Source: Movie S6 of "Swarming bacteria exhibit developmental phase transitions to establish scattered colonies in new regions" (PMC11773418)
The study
The authors film colonies of Capnocytophaga ochracea, a human oral bacterium that glides using the Type 9 secretion system, on agar under anaerobic conditions, and measure its collective movement by particle image velocimetry (PIV).

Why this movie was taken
It is the PIV version of the third example time-lapse of a swarm on 1% agar (Movie S3). A 5 µl drop of culture was spotted on Trypticase Soy-yeast extract-hemin agar, kept at 37°C in a humidified anaerobic box and imaged from above with a stereoscope. No fluorescent marker is used; the single panel is a greyscale image after background subtraction and filtering. Orange arrows are local velocity vectors computed on a regular grid from the drift of the light-intensity pattern between frames, smoothed over 10 frames; each reflects a local group of cells, not one cell. Images were acquired every 5 min; the printed clock runs from 24 h to 48 h. No scale bar is given.

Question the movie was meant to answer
Where, when and in which direction does the swarm move on the agar over this period, and how does its pattern change?

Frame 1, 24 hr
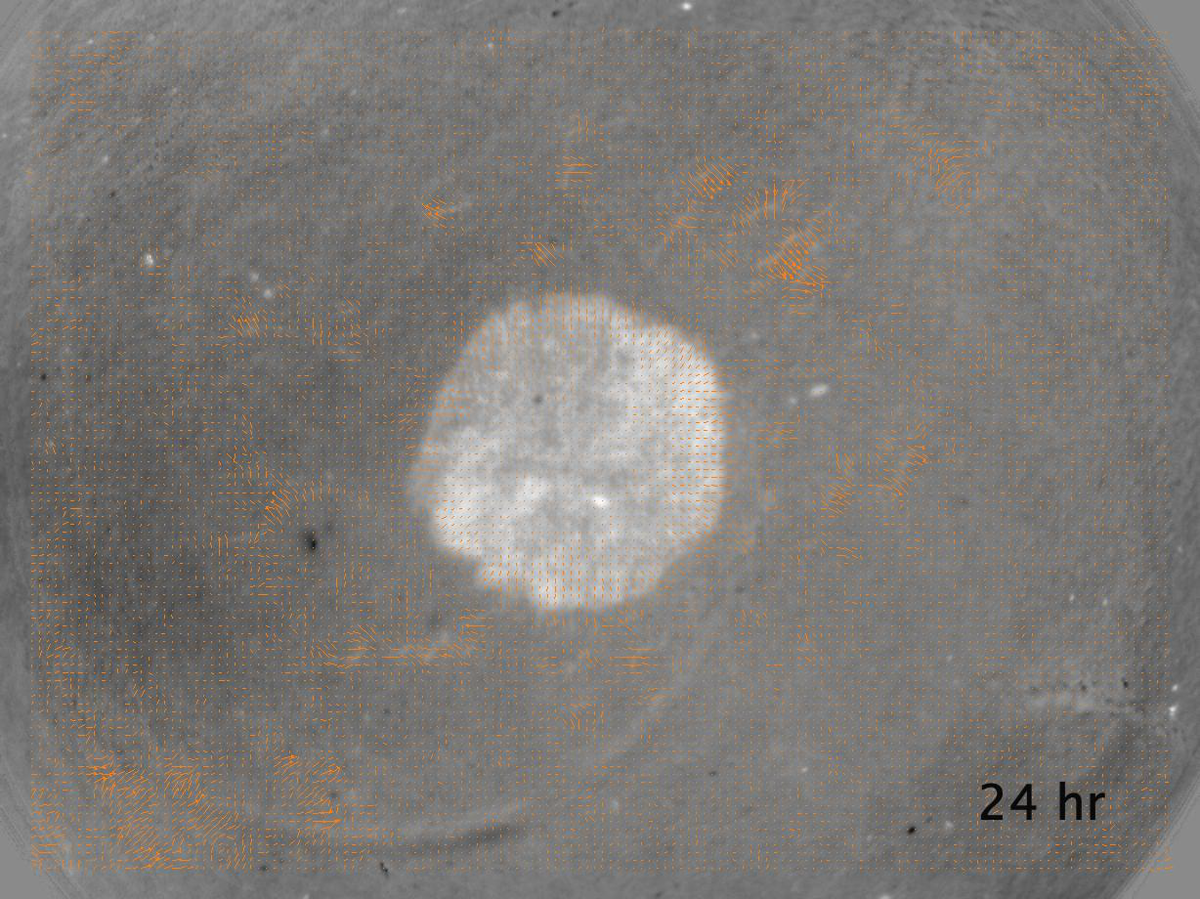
Capnocytophaga ochracea cells form a compact, roughly round colony where the drop was placed, and a swarm has already begun to spread from it as a few faint strands. These thin rods have no flagella. In related Bacteroidota, the Type 9 secretion system exports adhesins such as SprB, and a motor in the cell envelope driven by the proton motive force carries them along the cell surface, so that a cell gripping the agar glides forward; C. ochracea cells lacking this system are non-motile (PMC9127263). Packed cells align and push on one another, so growth, gliding and surface wetness together can turn single-cell motion into group flow. The experiment asks when and where that flow appears and which way it runs.

At 24 h the dense cell mass scatters light strongly, with a mottled interior that suggests uneven thickness. Its edge is only gently lobed, but short vectors all around its rim run outward while the interior is nearly still, which fits a colony edge creeping outward by growth, gliding or both. Beyond the edge, short strands lie on the agar on several sides, out to about half a colony width. Many of the longer vectors sit on them, so these probably track gliding groups. The large disordered patch of vectors far out on one side has no visible strand beneath it and is more likely noise in the background texture.

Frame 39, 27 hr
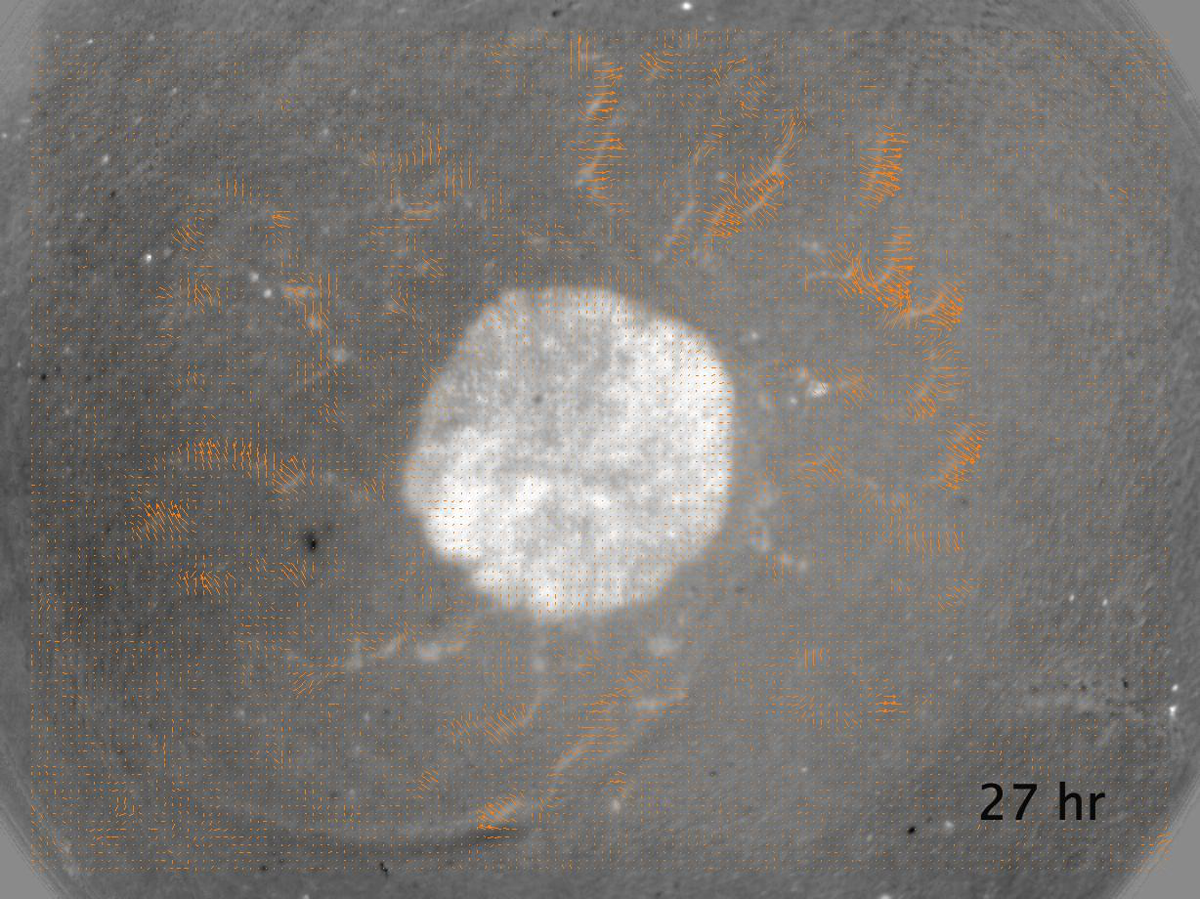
The swarm is now spreading across the agar, mainly as thin, branching streams ahead of the dense colony. The strands present at 24 h have lengthened, multiplied and gained small clumps, more than doubling the area they cover near the colony, and the longest vectors lie along them. On the flank with the strongest movement, the active patches have shifted outward by a few tenths of a colony width, into a broken arc. The disordered patch far out on the opposite side has faded without leaving strands, as expected of noise.

The apparently bare gap may hold a cell layer too thin to scatter much light, with strands where gliding cells bunch together. Many vectors cross the strands, so groups drift sideways as well as outward, more often clockwise around the colony than anticlockwise; PIV would miss flow along a uniform strand.

The colony itself scatters more light and is only about 5% wider. Its rim still moves slowly outward around a still interior, consistent with growth and thickening. Adhesin-driven gliding probably powers the spread, though a moving fluid film could contribute.

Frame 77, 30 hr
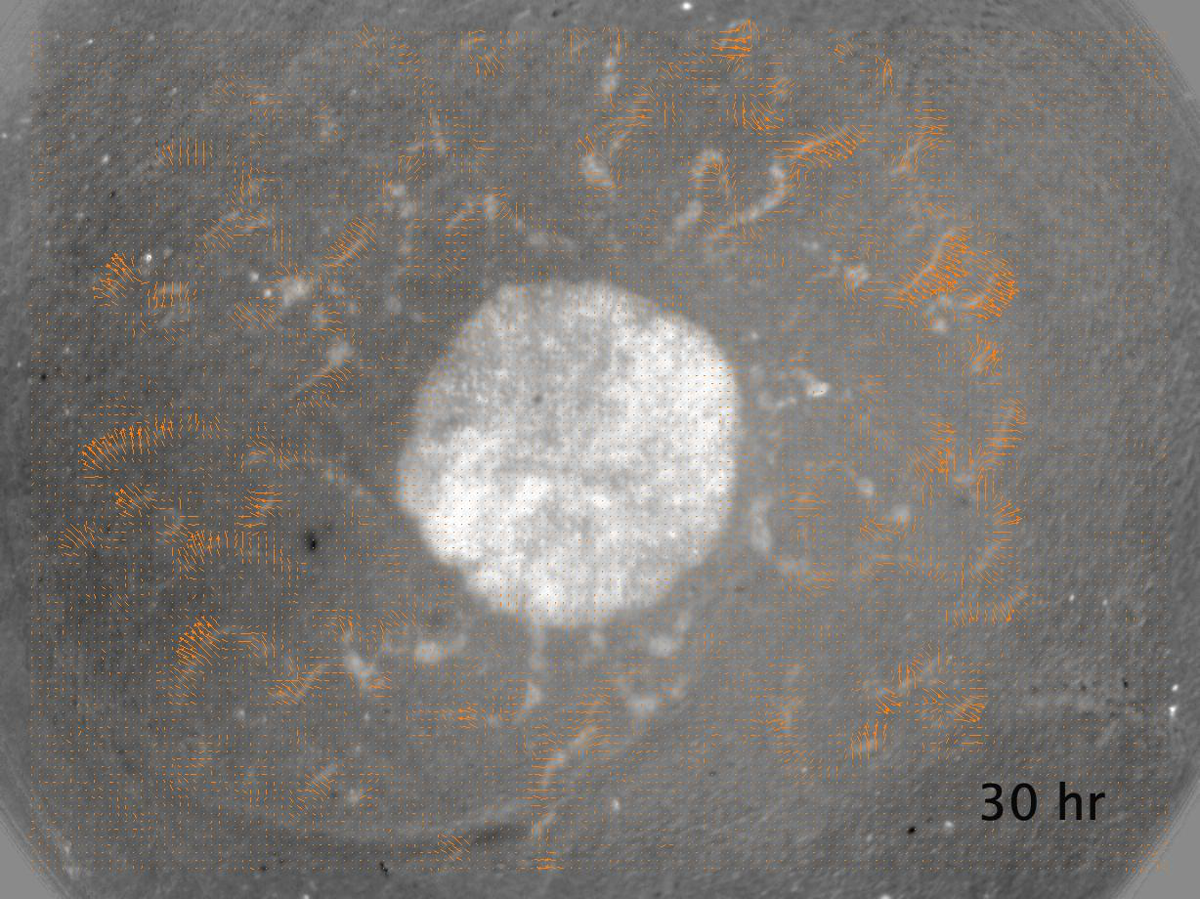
The swarm is separating into a mobile outer rim and a quieter inner zone where cells pile up in place. The rim advances steadily on both flanks, by roughly 0.15 to 0.2 colony widths over the interval. New active patches on the lower side make this broken ring more complete. The longest vectors stay with its outermost strands, some of which drift sideways as well as outward.

Behind the rim, strands and clumps become thicker and scatter more light, yet hardly move. One strand shows the handover: its inner part brightens and goes quiet while motion persists at its outer tip. Cells there have probably crowded, stacked and kept dividing, so fewer grip the agar and gliding no longer produces net flow. Back-and-forth movement within a clump could also go undetected by PIV.

The central colony widens only slightly, so the spread depends mainly on cells already out on the agar, though a thin layer may still feed them.

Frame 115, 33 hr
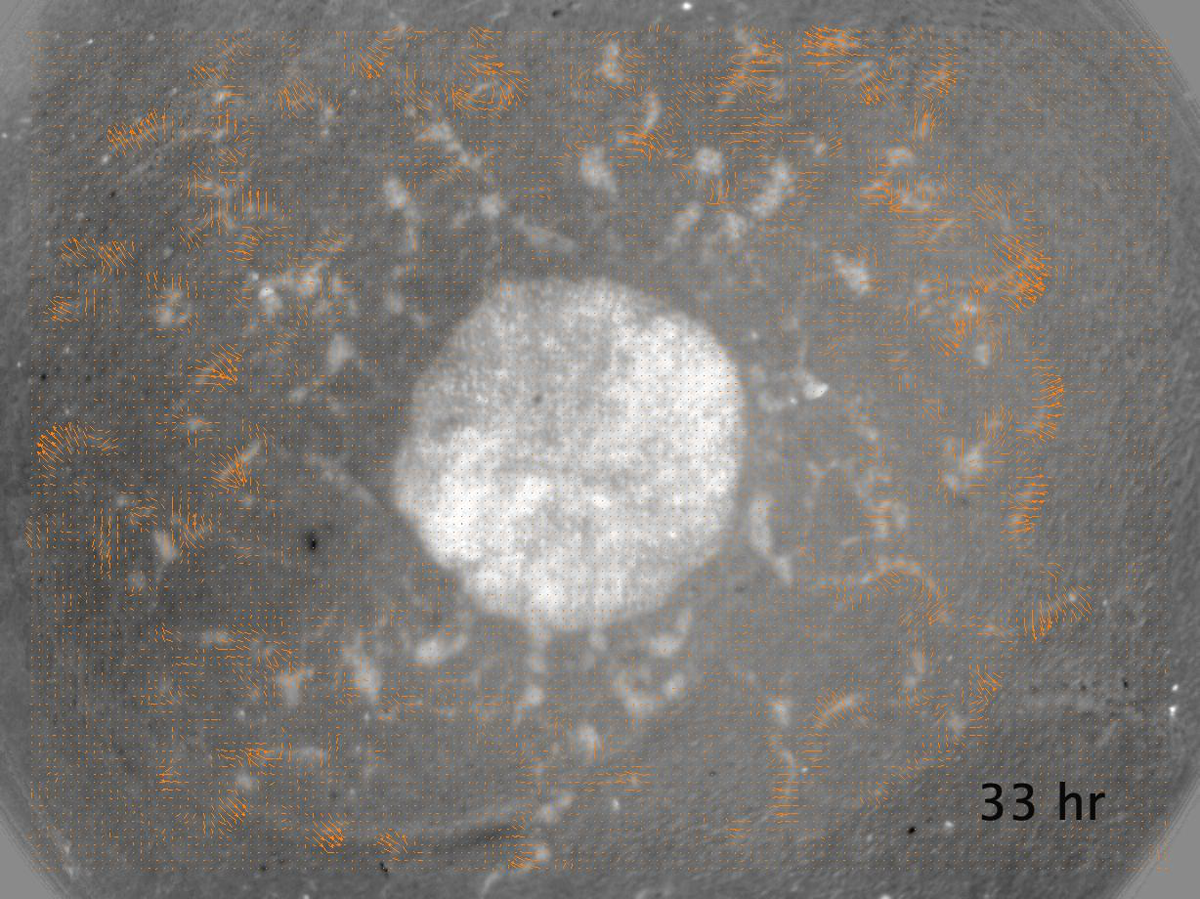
The swarm keeps advancing as a broken ring while its moving strands fold, merge and leave clumps of cells behind. The outer strands have moved a further 0.1 to 0.2 colony widths on both flanks, and the longest vectors stay with them. On the most active flank, two neighbouring strands sweep together; their leading part remains mobile while small, slower clumps appear behind. Nearby, another strand bends into a small loop that fills in, and its motion weakens.

This supports the handover from gliding to piling up. Aligned rods probably move as groups until streams meet or turn back on themselves, trapping cells where they crowd and stack. In the related glider *Flavobacterium johnsoniae*, collective gliding can form rotating vortices (PMC9127263), but the loop here shows no clear sustained rotation. Older clumps nearer the colony thicken in place, probably by growth plus arriving cells, while the colony barely widens. On the upper side, activity was already at the limit of the tracked area by 30 h, and on the opposite flank it now gets there too, so further advance in those directions cannot be measured.

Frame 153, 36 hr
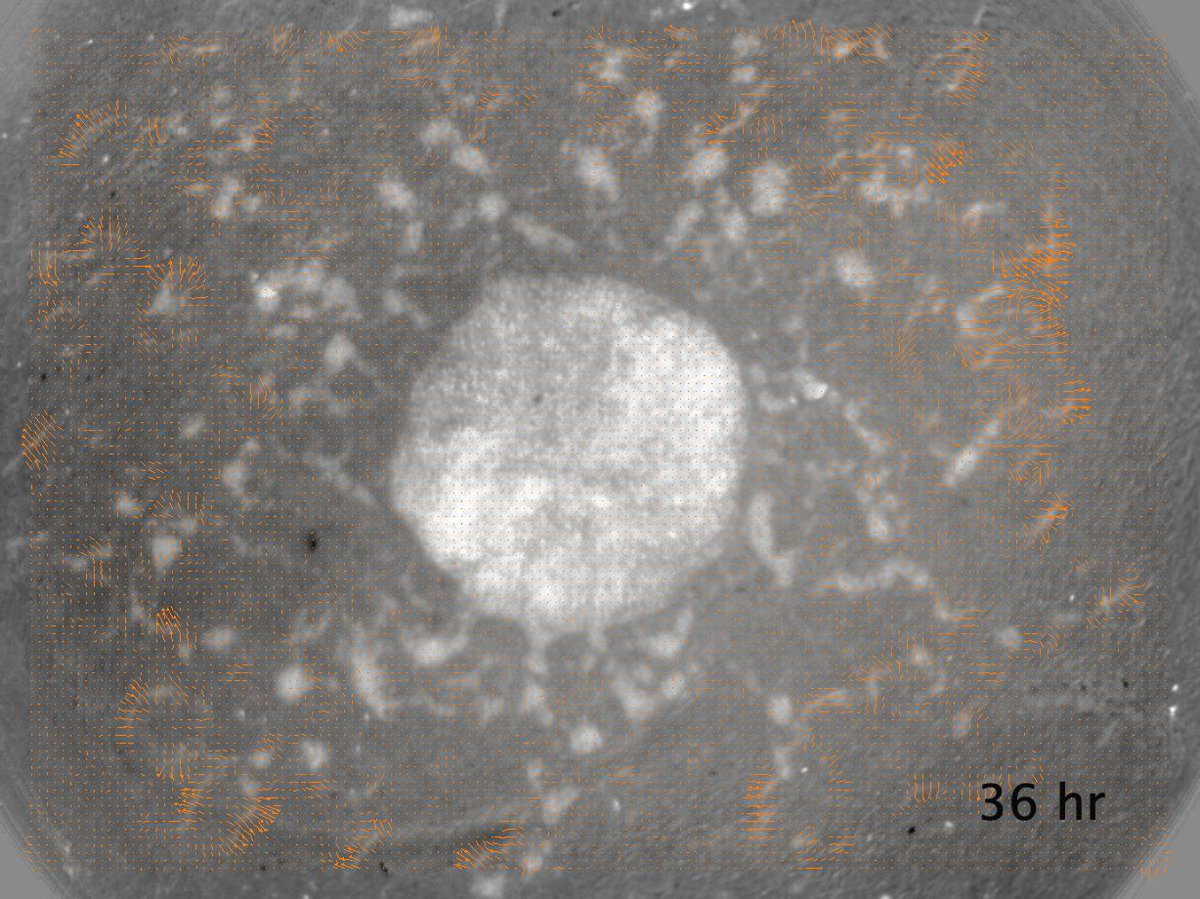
The swarm is still spreading, but its advance has slowed on the most active flank, and more of its cells are settling into clumps. Most of the front there gains less than 0.1 colony widths, while its upper end still moves out by about 0.2 and one stream below it by about 0.15. Drying agar, local nutrient depletion or loss of cells to the clumps could each cause this. Faint clumps now lie beyond the tracked area above and below the colony, so weaker vectors there need not mean that all movement has stopped.

One patch behind the front draws out into a straight, radial strand: its inner end stays fixed while cells extend it outward, with motion concentrated at the leading end. Just above it, scattered groups join into a cup open toward the front. Both shapes fit aligned cells gliding outward while those behind jam and accumulate. Near the upper side of the colony, older strands have shortened into rounder, quiet clumps, probably by inward packing and growth. The colony's outline is almost unchanged.

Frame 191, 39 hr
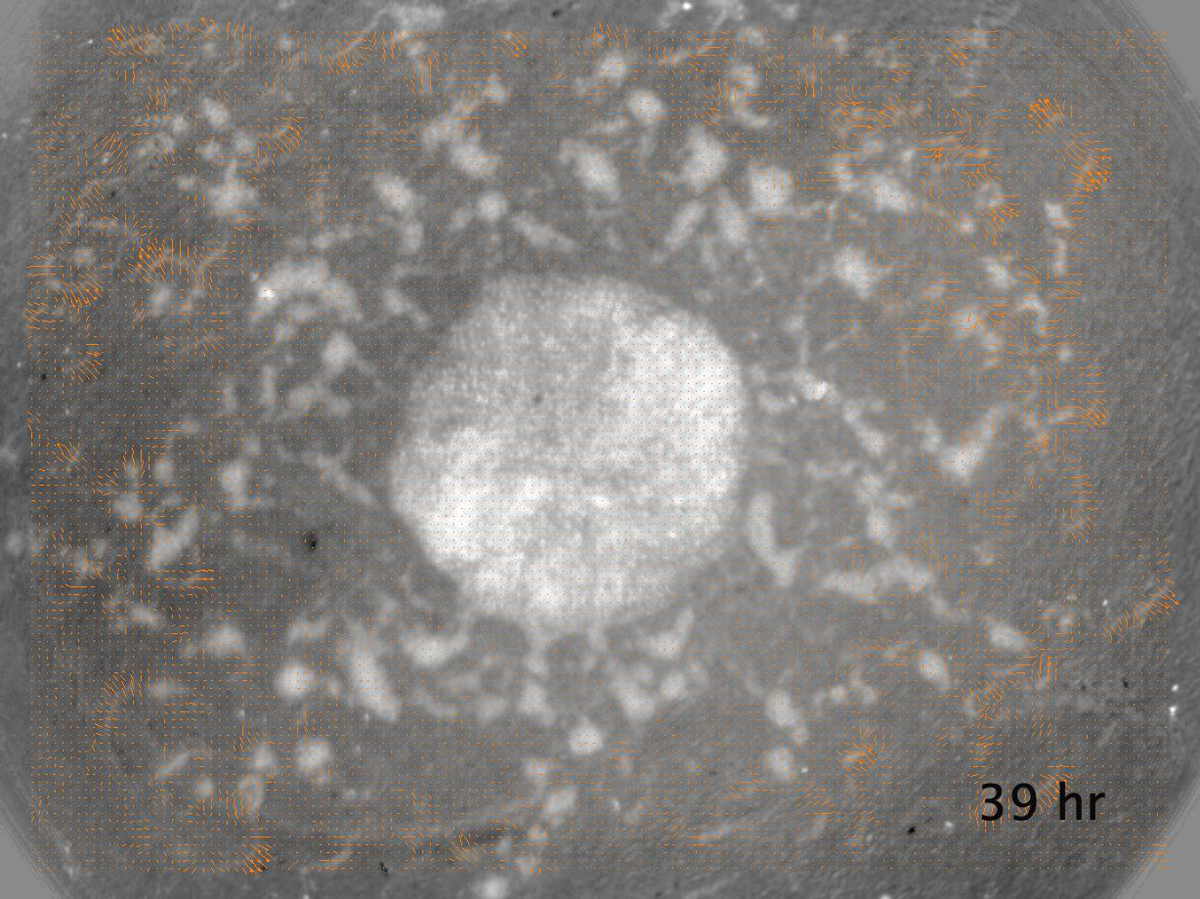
The swarm is breaking up into more clumps, and coordinated movement is shrinking to scattered groups near its rim. On the most active flank, the cup did not keep streaming outward: its arms closed into a loop, then collapsed into small clumps. That shows inward gathering as well as outward gliding, which my 36 h reading of the shape missed. Beside it, cells form a strand running along the front. Its lower part breaks into quiet clumps, while its upper end stays mobile and shifts outward by roughly 0.1 colony widths.

The radial strand thickens at its fixed inner end, where a second arm joins to make a V, and a thin extension still reaches toward the front. Rods probably jam at such junctions, and each clump then grows by division and capture of arriving cells. Toward the opposite flank's lower side, curved moving fronts have likewise given way to slower clumps. Local crowding may therefore be slowing the swarm, though drying or nutrient loss remain possible. The colony's outline is unchanged.

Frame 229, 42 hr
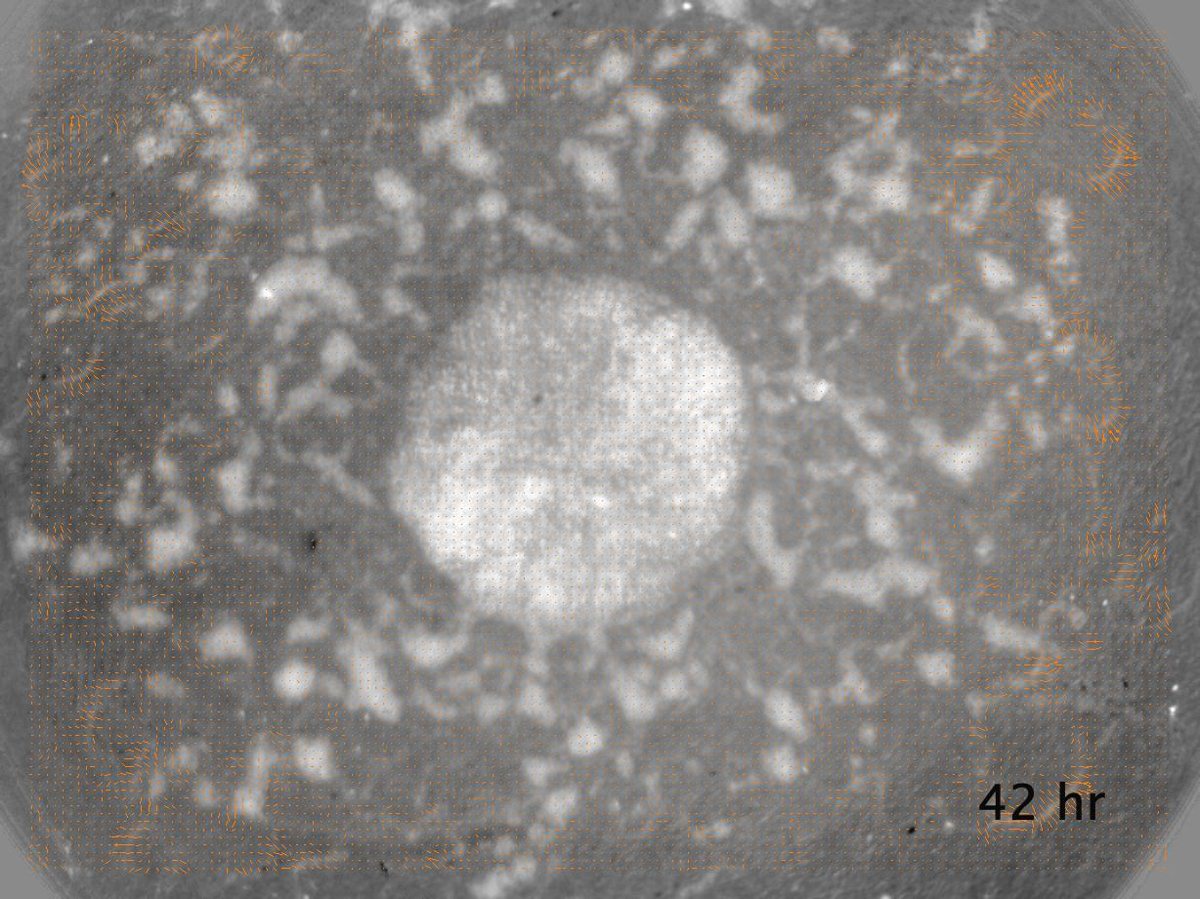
The swarm now moves mainly in small groups at its rim, while most of the territory behind has condensed into stationary clumps. At the upper part of the most active flank, two groups creep outward by about 0.1 colony widths and spread into short arcs. The front-parallel strand, whose upper end was still mobile at 39 h, is now thicker and stays in place.

Just behind this front, cells gather into two rings around sparse centres, while the V fills in toward a cup and its thin outward link breaks up. Streams probably curve and meet their neighbours, then jam, drawing cells from the surrounding thin layer. A faint curved strand and short branches also become clearer in the apparently bare inner zone. This supports a sparse cell layer there that can still gather, though local growth could contribute. On the opposite flank, small clumps thicken as motion weakens. The colony's outline holds, so cells already outside it account for most of the visible rearrangement.

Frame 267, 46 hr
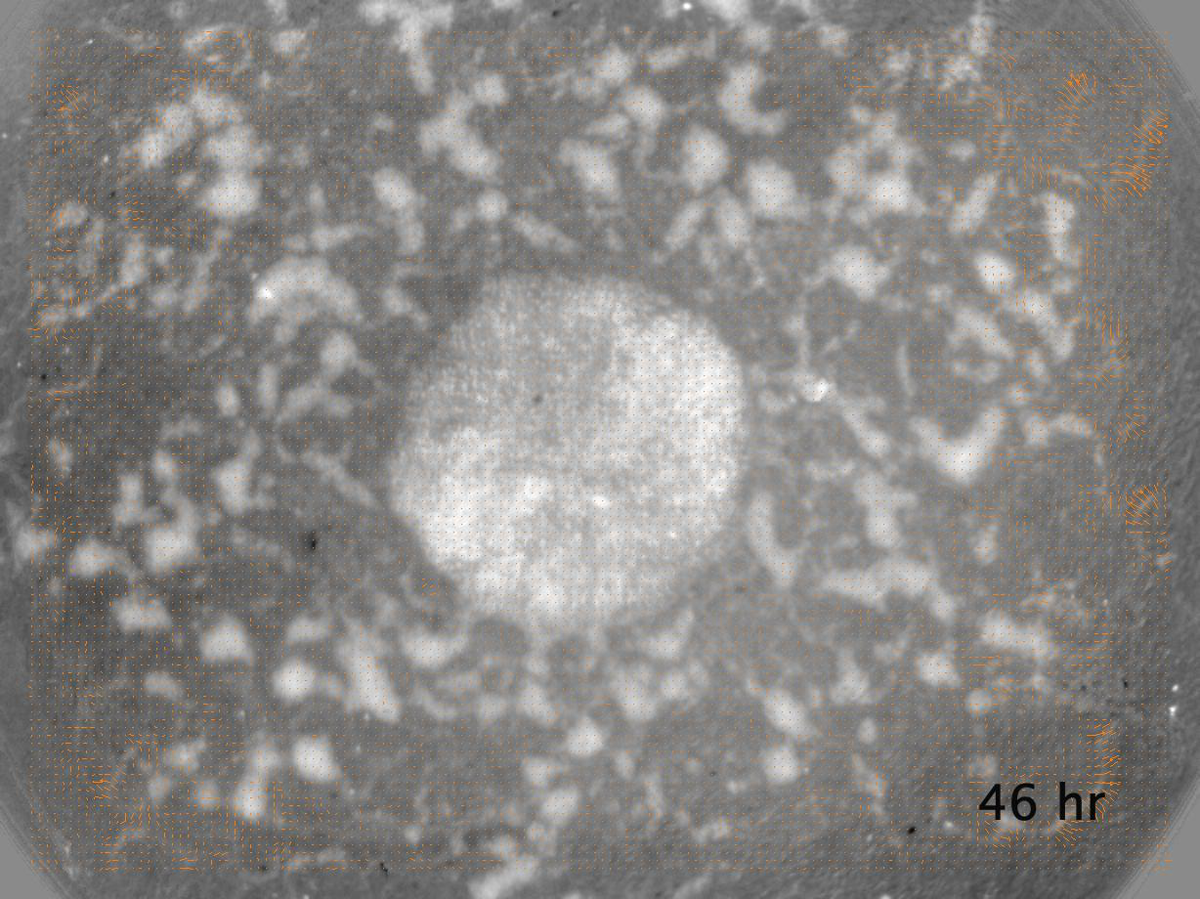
The swarm is close to a standstill overall, with only a few groups of cells still gliding at its outer limit. On the most active flank, the two upper groups creep out by about another 0.1 colony widths, and a short front lower down by slightly less. Another group midway keeps long vectors for hours yet barely advances, so its cells are probably gathering or turning locally, although it lies close to the limit of tracking.

Beside the V, cells thicken into a new strand that runs outward, then bends along the front and ends in a thin tail toward that group. This looks like a trail: leading cells glide on while those behind jam and multiply. The V itself keeps its shape, so it has not continued filling into a cup as I suggested at 42 h.

One of the two rings loses its open centre and condenses, while the other stays open. Motion weakens further on the opposite flank as its curved strands break into clumps. The colony's outline is unchanged.

